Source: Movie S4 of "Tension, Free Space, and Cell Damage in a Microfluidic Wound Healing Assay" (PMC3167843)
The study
The authors grow confluent sheets of mouse mammary epithelial cells in a fibronectin-coated microfluidic channel. Side-by-side laminar streams, one with trypsin and the others with medium, remove cells from one lane without scraping. They use this to study the effects of free space separately from those of cell damage, and compare it with the classical scratch assay.

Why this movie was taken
It is the trypsin-denuded "model wound", to be compared with a scratched sheet. The left side of the channel has been cleared with trypsin; no peroxide, lysate or blocking antibody is mentioned for this movie. Medium then flows slowly through the channel (generally 0.5 µl/min). Cells are stained with CMFDA, a fluorescent dye that labels the cells, shown in grey; it does not report a specific protein. Single panel, 25x objective, scale bar 100 µm. The printed clock runs from 0 to 22 h over 133 frames, so about 10 min per frame. The cell density of this sample is not stated.

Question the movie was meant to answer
After space is opened without scratching, how, if at all, do cells at the edge and cells further back move over time?

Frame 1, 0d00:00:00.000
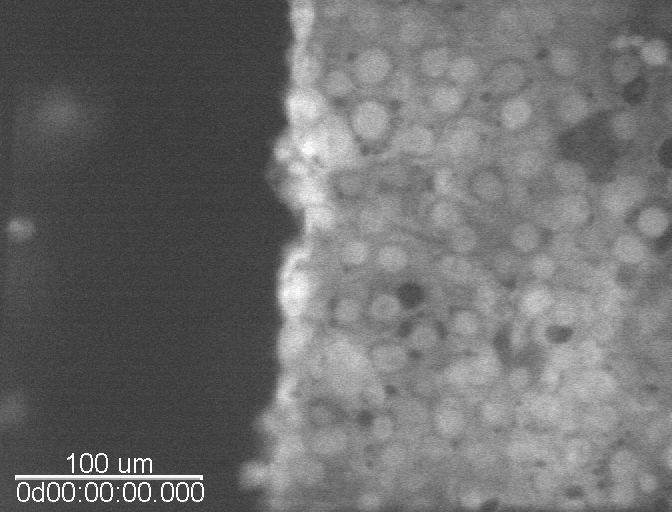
This is a sheet of mouse mammary epithelial cells on fibronectin. In such epithelia, cadherin junctions tie neighbours together and link their actomyosin networks, so the sheet carries tension, while integrins grip the matrix below. A cell with neighbours on all sides has little room to advance. A cell with a free side can extend a lamellipodium there, pull on the matrix and, through its junctions, draw followers along. Scratching opens space but also tears cells, spilling their contents. Here trypsin cut the adhesions of one lane and flow carried those cells off, so the experiment asks whether free space, with little cell damage, is enough to mobilise the edge and the rows behind.

At time zero the sheet is still closely packed, with many round profiles about 15 µm across that are probably nuclei, and a few dark patches that could be small gaps or weakly stained cells. The border is fairly straight, and its cells form a bright, lumpy rim. Only one dim fringe, less than about 10 µm wide, projects from it, just above a notch. CMFDA fills the cell, so the brightness probably means the marginal cells are thick and rounded, perhaps retracted after partial trypsin exposure or recoil of the released sheet. The cleared lane is almost cell-free, and migration has not visibly begun.

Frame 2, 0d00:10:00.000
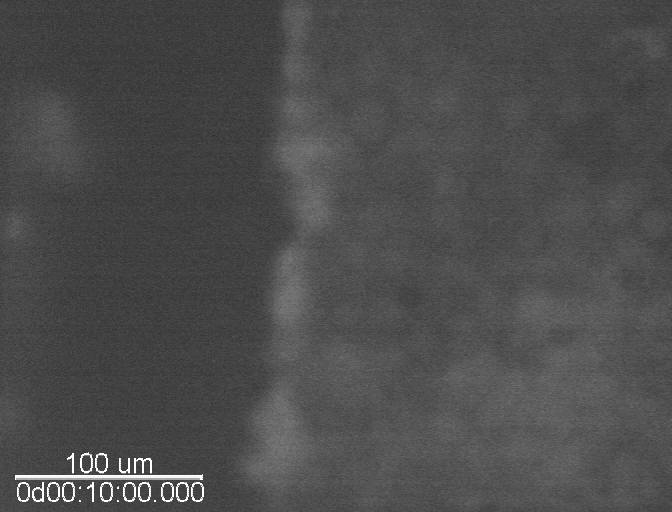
The wound border has essentially held its place through the first ten minutes. The marginal cells keep the same bulges and notch along the free edge, with no shift larger than a few micrometres, which this blur cannot resolve. The sheet has therefore neither recoiled far nor advanced as a front. The whole field is dimmer and softer because focus has probably drifted, so the fading says nothing about dye loss or cell death, and thin lamellipodia would be missed.

The marginal cells still stand out from the dimmed interior, which supports the earlier reading that they are thick and rounded. If the focal plane has moved up, they are the part of the sheet tall enough to reach it. Such cells would probably have to rebuild integrin contacts with fibronectin and spread before they could pull on their followers. Whether that has begun, and whether the rows behind are moving, cannot be judged here.

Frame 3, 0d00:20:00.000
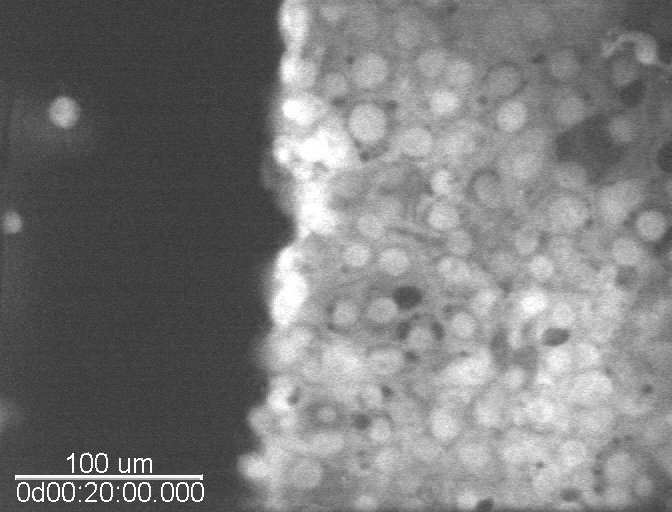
The wound edge still holds its place at 20 minutes, and no clear spreading has begun. With focus recovered, the dim, smooth-edged fringe just above the notch is seen again; it was already there at time zero and is still only about 10 µm wide. Since CMFDA fills the cytoplasm, its faintness suggests a thin layer, either a lamellipodium left or formed soon after trypsin, or a bleb or cell flank. Most other marginal cells remain bright and lumpy, so they are probably still thick, and there is no coordinated advance.

The rows behind stay packed, their round profiles and small dark patches intact, with no opening of the sheet toward the wound. The recovered signal fits focus as the cause of the earlier dimming, not dye loss. Two rounded cells remain in the cleared lane near their earlier positions, so they probably retain some adhesion despite trypsin and flow.

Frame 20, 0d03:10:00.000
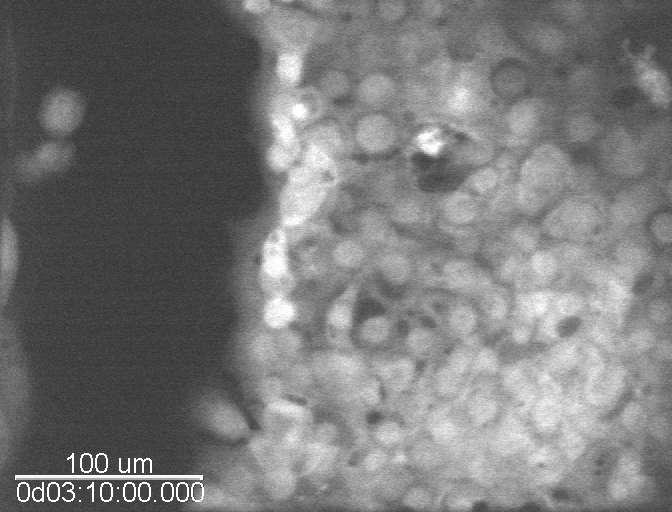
The sheet has begun to spread into the free lane, unevenly and at different times along its border. The notch fills first: from about 50 min a dim, smooth fringe grows there, reaching roughly 20 µm by 1 h 30 min. Other stretches gain about 10-15 µm by 3 h 10 min, mostly more slowly. The low CMFDA signal fits thin cytoplasm, probably lamellipodia driven by actin assembly and gripping fibronectin. The staggered start may reflect uneven recovery of trypsin-cut adhesions. Just above the notch, the first fringe fails: by 1 h 40 min a gap opens within it, crossed by a thin strand, and is filled again by about 3 h.

The bright rim cells move little, two of them as rounded beads, so my assumption that they must spread before the edge can advance now looks doubtful; neighbours may be spreading around or beneath them. Near the lower margin, a round marginal cell stretches out at about 2 h 20 min and leans into the lane, separated from the sheet by a dark slit.

The rows part as they move. Cells just behind the edge shift about 5 µm toward the wound, while deeper rows shift 4-5 µm away from it, mainly between about 1 and 3 h. Survivors in the lane stay put, so stage drift is unlikely. The deeper sheet may be retracting after losing its neighbours, or being drawn elsewhere by its own tension. One dark patch closes, while another opens by 2 h 50 min beside a bright, granular clump, possibly a dying or extruding cell.

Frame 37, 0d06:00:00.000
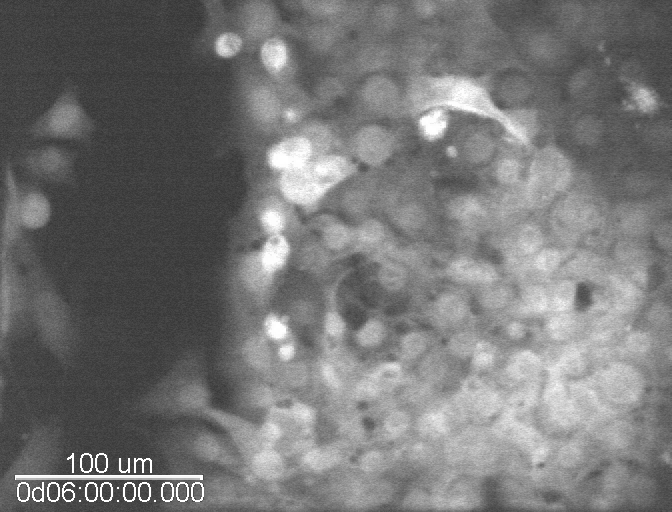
The edge is still advancing, but unevenly. The upper margin gains roughly 10-15 µm and the middle little. Near the lower margin, the leaning cell flattens into a triangle and extends about 30 µm, keeping a thin tail to the sheet. It probably crawls on its own lamellipodium, with adhesion holding its rear, and followers do not yet stream behind it.

Dim cell bodies with nucleus-like profiles now lie ahead of the bright beads, which stay put, supporting neighbours spreading past or beneath them. One bead shrinks and splits into two, suggesting fragmentation of a dying cell, though division or separation of two cells is possible.

Behind the rim, neighbours close the gap beside the granular clump by about 4 h 40 min, and one cell there stretches into a taut-edged arc, probably under tension. Other gaps remain, and nearby round profiles barely shift toward the wound. A survivor in the cleared lane changes from round to triangular by 4 h 10 min, consistent with re-established matrix adhesion after trypsin.

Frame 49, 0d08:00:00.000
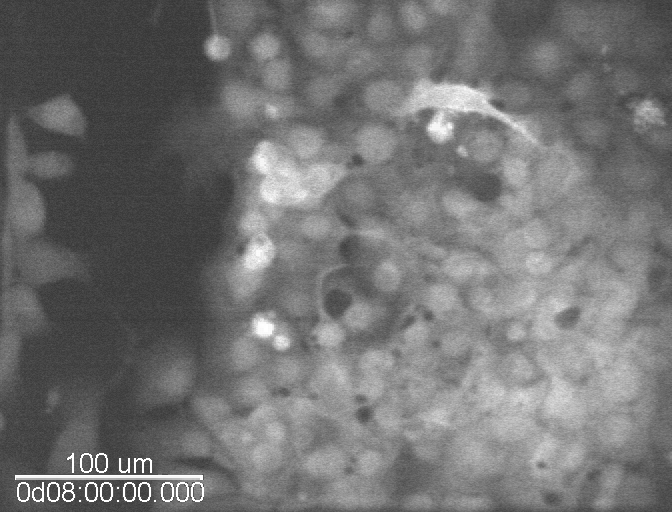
The edge now carries its own bright rim forward, so my view that these cells stay put no longer holds. The large bright cluster moves about 10 µm toward free space and the beads below about 7 µm. They may ride on neighbours spreading beneath them, or be regaining traction. One bead also dims, which fits flattening. From about 6 h 20 min a faint fringe grows from the upper margin, reaching roughly 30 µm by 8 h; it is probably a new lamellipodium, although part of it is out of focus.

Motion fades with depth: profiles just behind the middle rim move about 5-8 µm forward, while the taut arc cell and its neighbours hardly advance. This fits weak pulling through junctions, but followers could also be crawling. New gaps open in the interior, so strain may exceed what some contacts hold.

The leaning cell loses its visible tail by about 7 h 20 min and becomes rounder, probably because its rear attachment released. Across the lane, flattened cells now line the far side, and one sends a long, thin, curved process toward the leaning cell, so cells outside the sheet are also taking up the free space. Near the upper margin, a bright oval cell gives way to two dimmer profiles, possibly division.

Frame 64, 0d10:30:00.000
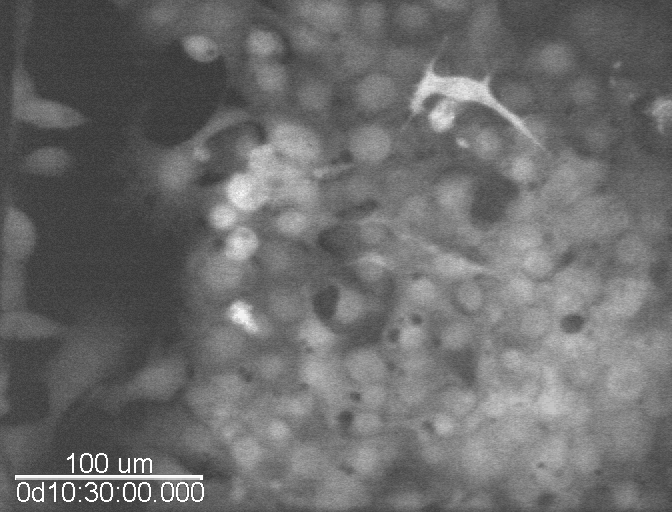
The margin is now advancing along more of its length, and rows just behind it follow more weakly. The bright rim cells gain about 9-17 µm in 2.5 h, and the dim edge ahead of the middle rim gains about 14 µm. Profiles behind move roughly 3-6 µm, while deeper ones show no common drift toward the wound. This graded response fits pull through junctions, or crawling into room freed ahead.

At the upper margin, cells push outward from about 9 h 20 min. By 10 h 30 min a thin curved strand runs from the sheet to an outlying cell, with a gap behind it, so local traction probably outpaces contact with followers.

The arc cell grows spiky corners but stays put, probably pulling on fixed anchors or partly retracting, while the gap below it widens. The two bright fragments rejoin into one irregular clump, making division unlikely and a dying cell more plausible. Near the lower margin, the leaning cell elongates again, close to the spreading cells in the lane.

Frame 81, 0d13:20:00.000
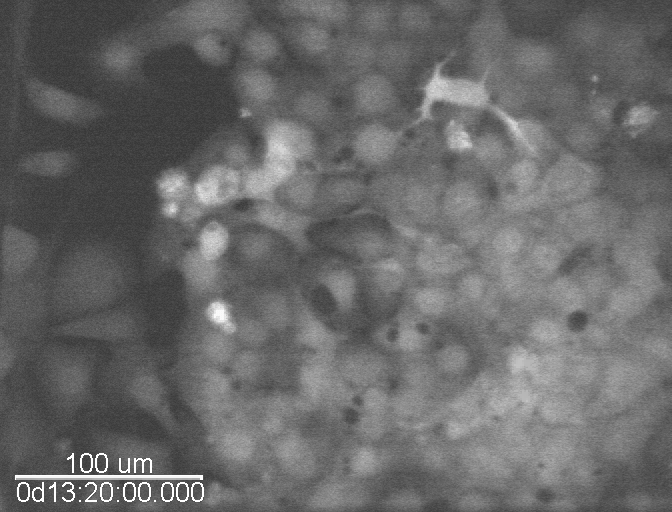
The rim keeps advancing, but one of the outlying cells ahead of it fails. The strand behind the upper outlier thins and straightens to about 12 h, probably under tension. By 12 h 20 min the cell has collapsed into a bright, spiky body with a beaded strand, and by 12 h 50 min it is a lobed cluster with a small satellite. This suggests retraction followed by apoptotic fragmentation, though detachment stress or an abnormal division is possible. Traction ahead of the sheet therefore does not guarantee lasting adhesion.

The bright rim cells and the clump I take to be dying move about 12-17 µm outward together, supporting passive carriage of that clump by the sheet. Deeper profiles and gaps barely shift, so movement still fades with depth. Below the arc cell, neighbours fill the gap by the end, while that cell shortens its long process without travelling.

Broad, thin cells now fill much of the lower lane, making it unclear how much closure comes from the sheet. One of them spreads across the lane and reaches the middle rim by about 11 h 30 min, but a dark gap opens between them by 12 h 50 min and persists at 13 h 20 min. The first contact therefore did not hold, perhaps because no firm junction had formed.

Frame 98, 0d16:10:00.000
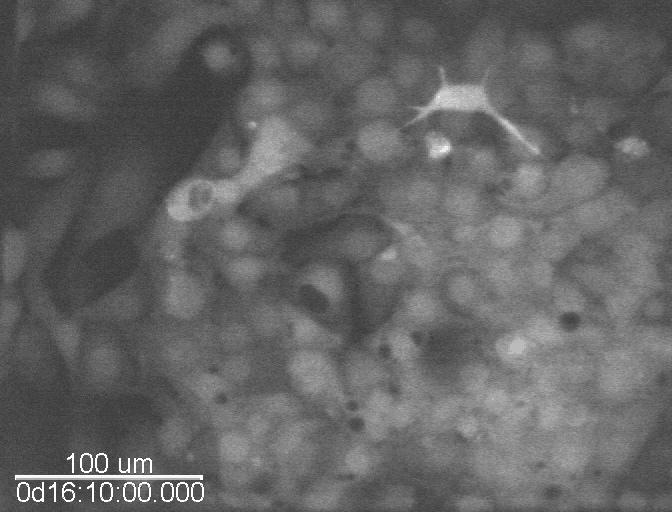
The sheet now meets the cells in the lane along its middle front, while dying cells disappear from the edge. The dark gap narrows through 14 h 20 min and is largely bridged by 15 h 10 min, so the free space there closes from both sides. The broad lane cell then does not stay: from about 14 h 40 min it slides roughly 45 µm along the front into the long open gap above, and by the end a new hole lies where it had been. Lane cells thus trade places with free space, crawling on their own rather than as part of the sheet.

The lobed remnant of the failed outlier shifts along the rim, breaks into granules by 14 h 20 min and is nearly gone by 15 h 40 min. The bright clump vanishes between 15 h 10 min and 15 h 20 min, and the middle rim bead also turns dim and granular. These changes fit apoptotic disintegration, with debris washed away by flow or engulfed by neighbours.

The upper bright rim cell advances about 14 µm, stretches a neck toward its follower and shows a sharper dark inclusion, perhaps a vacuole or an engulfed cell. Deeper gaps move only about 4-6 µm wound-ward, so the gradient persists. The arc cell still holds its place despite remodelling its processes.

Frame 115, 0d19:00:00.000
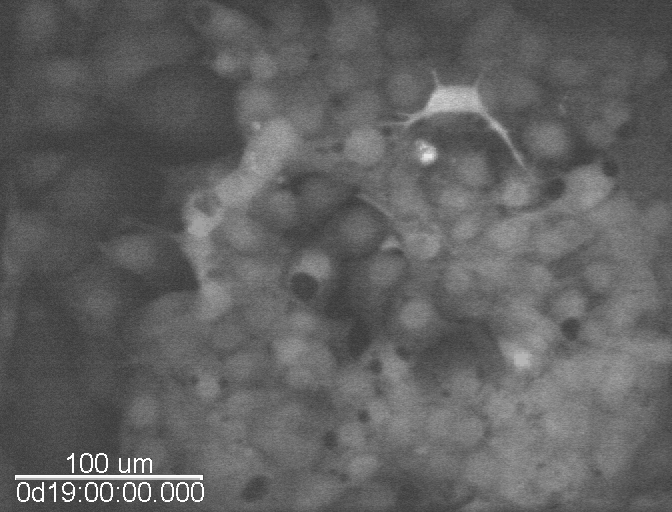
The middle front loses ground while cells of the lane and the sheet edge below it keep spreading. The upper bright rim cell slips along the edge and ends about 5 µm farther from the lane, its neck toward the follower shorter and thicker. Beneath it, a round marginal cell drifts back about 10 µm by 18 h 10 min, then steps back about 7 µm more between 18 h 40 min and 19 h. The final step, with the edge now concave, suggests lost front adhesion and recoil under actomyosin tension; the slow drift before it could be traction from the cells behind. A dark gap reopens, crossed by a thin strand to a triangular lane cell, so the earlier bridging was not stable closure.

The broad lane cell that slid along the front settles in the upper gap by about 17 h 20 min and flattens there. Its rim is nearly as dark as free space but its brighter, nucleus-like centre shows that a thin cell covers it. The lower margin gains roughly 15-20 µm. Some profiles behind the middle rim still shift about 4-5 µm wound-ward, against its retreat; this makes simple towing by the rim insufficient and favours some active crawling there. Farther back, new holes open from about 17 h 40 min. A bright granular body beside them vanishes between 18 h 30 min and 18 h 50 min, so loss of a dying cell may contribute. The arc cell stays almost fixed.

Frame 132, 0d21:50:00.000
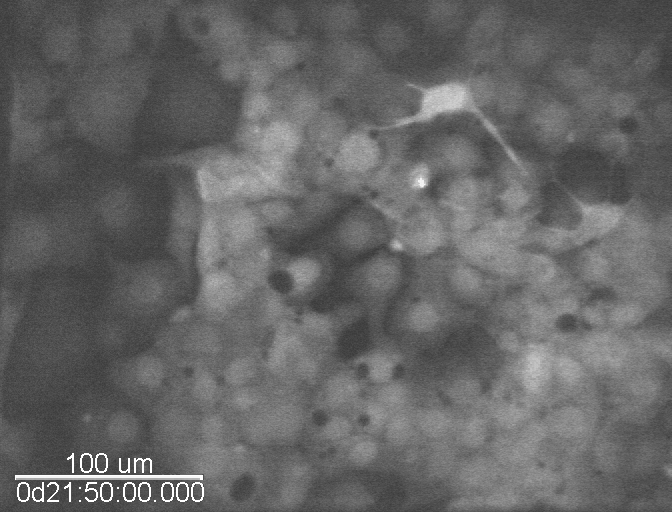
The lane is now covered almost throughout by thin cells, while the sheet's middle front remodels rather than advances. The gap reopened at 19 h is largely refilled by about 20 h, as dim cells settle against the rim, but the recoiled marginal cell does not regain its lost ground. Two of the darkest areas beside the rim show round, brighter centres, so they are very flat cells with nuclei rather than free space; only narrow slits between cells could still be open. Their low CMFDA signal fits cytoplasm spread thin.

The upper rim cell shifts roughly 15-20 µm along the edge, broadens into a sharp-cornered sheet and loses its dark inclusion by about 20 h 20 min, perhaps as a vacuole emptied or an engulfed cell was degraded. The straightened border suggests tension along the margin, possibly from an actomyosin cable. From its corner, a thin process runs along the boundary between the two flat lane cells.

Well behind the edge, a hole that was small at 19 h widens until about 20 h and comes to span roughly 40 µm in several compartments, leaving thin strands and a stretched neighbour. Local contractility probably exceeds junction or matrix adhesion there, though cell loss could contribute. The arc cell and some nearby profiles shift only about 4-5 µm wound-ward. Thus free space with little deliberate damage mobilises mainly the margin, with weak, uneven following behind, and much of the lane is filled by cells that were not part of this edge.

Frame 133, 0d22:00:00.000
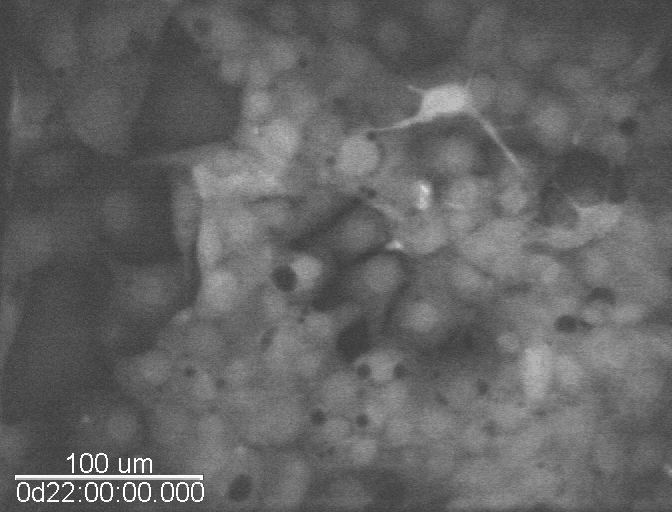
The sheet is still remodelling at 22 h, but the middle front gains no clear ground in this last 10 minutes. The rim cell's corner moves only about 2 µm, close to what one interval can resolve, and its thin process still runs between the two flat cells that now occupy the lane beside it. A dark slit becomes clearer along the inner side of this cell, perhaps a strained or loosening contact, although one frame cannot show whether it will separate.

Farther back, the recent hole keeps its compartments and hardly changes. Its smaller compartment is greyer than the larger one, so a thin neighbour may be spreading into it, but one interval shows no clear step in repair. The arc cell keeps its body and long processes almost fixed, which fits firm anchorage.

The movie therefore ends with the lane covered by cells, probably apart from narrow slits, while holes remain inside the sheet. Coverage is not the same as a rebuilt epithelium, since CMFDA does not show whether lane and sheet cells have formed junctions. Free space mobilised the margin, with weaker, uneven following; without the scratched sheet here, the movie cannot show what damage would add.

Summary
The epithelium is a sheet of cells joined by contractile junctions and gripping fibronectin. Trypsin gives the marginal cells a free side, onto which they can spread. At 0 h the edge is compact and lumpy. Thin cytoplasm, probably lamellipodia, first fills a notch between about 50 min and 1 h 30 min, and extends beyond most of the rim by 3 h 10 min, perhaps as matrix adhesions recover unevenly. Meanwhile deeper rows shift 4-5 µm away from the wound. The rim cells themselves move outward between 6 and 16 h, with weaker following behind. One outlying cell collapses at about 12 h 20 min, and other bright remnants disappear by 15 h 40 min, probably after apoptosis. Cells in the lane spread and multiply or arrive from out of view. One touches the middle front by about 11 h 30 min, parts from it, and then slides along the front into the upper gap from about 14 h 40 min. Other contacts form by about 15 h 10 min, but a marginal cell draws back until 19 h and a gap reopens. By 22 h the original border has gained roughly 20-75 µm, depending on place, and very flat, nucleated cells cover almost all the remaining lane. Closure therefore combines uneven advance of the sheet, limited by adhesive failure and internal tension, with spreading of separate lane cells.

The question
Partly answered. Edge cells spread and advance unevenly into the free space, starting within the first hours (0 h, 3 h 10 min, 10 h 30 min), then partly retract and remodel (16 h 10 min, 22 h). Cells further back first part: rows near the edge move about 5 µm wound-ward and deeper rows a similar distance the other way by 3 h 10 min. Later following fades with depth. A dark spot behind the middle rim moves roughly 20-25 µm wound-ward from 10 h 30 min to 22 h, if it is the same spot throughout; a similar spot about 150 µm behind the original edge stays within roughly 8 µm over that time. Free space without scratching is thus followed by mainly marginal migration, and much of the lane is covered by cells not seen to leave this edge. Without a scratched or undisturbed sheet, the movie cannot separate the effects of space, residual trypsin, flow and background motion.

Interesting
1. A bright, taut cell well behind the edge keeps its place from 10 h 30 min to 22 h, shifting only about 8 µm while remodelling its long processes. It could be a contractile, myoepithelial-like cell or a stressed cell retracting on fixed anchors. Its persistence is clear; its identity is a guess. Keratin-14, smooth-muscle actin and vinculin staining, plus laser cutting of a process, would test this.

2. Interior holes open far from the wound. The largest starts small at about 19 h, soon after a bright granular body beside it disappears, and widens until about 20 h; some earlier holes refill. Contractility may exceed adhesion, or cells may be lost. I am confident about the holes, not the cause. E-cadherin and caspase reporters, with low-dose blebbistatin and an unwounded control, would help.

3. A rim cell shows a dark inclusion at 16 h 10 min, gone by about 20 h 20 min. It could be a vacuole or an engulfed cell being degraded; confidence is low. Confocal stacks with membrane, nuclear and LAMP1 markers would distinguish them.

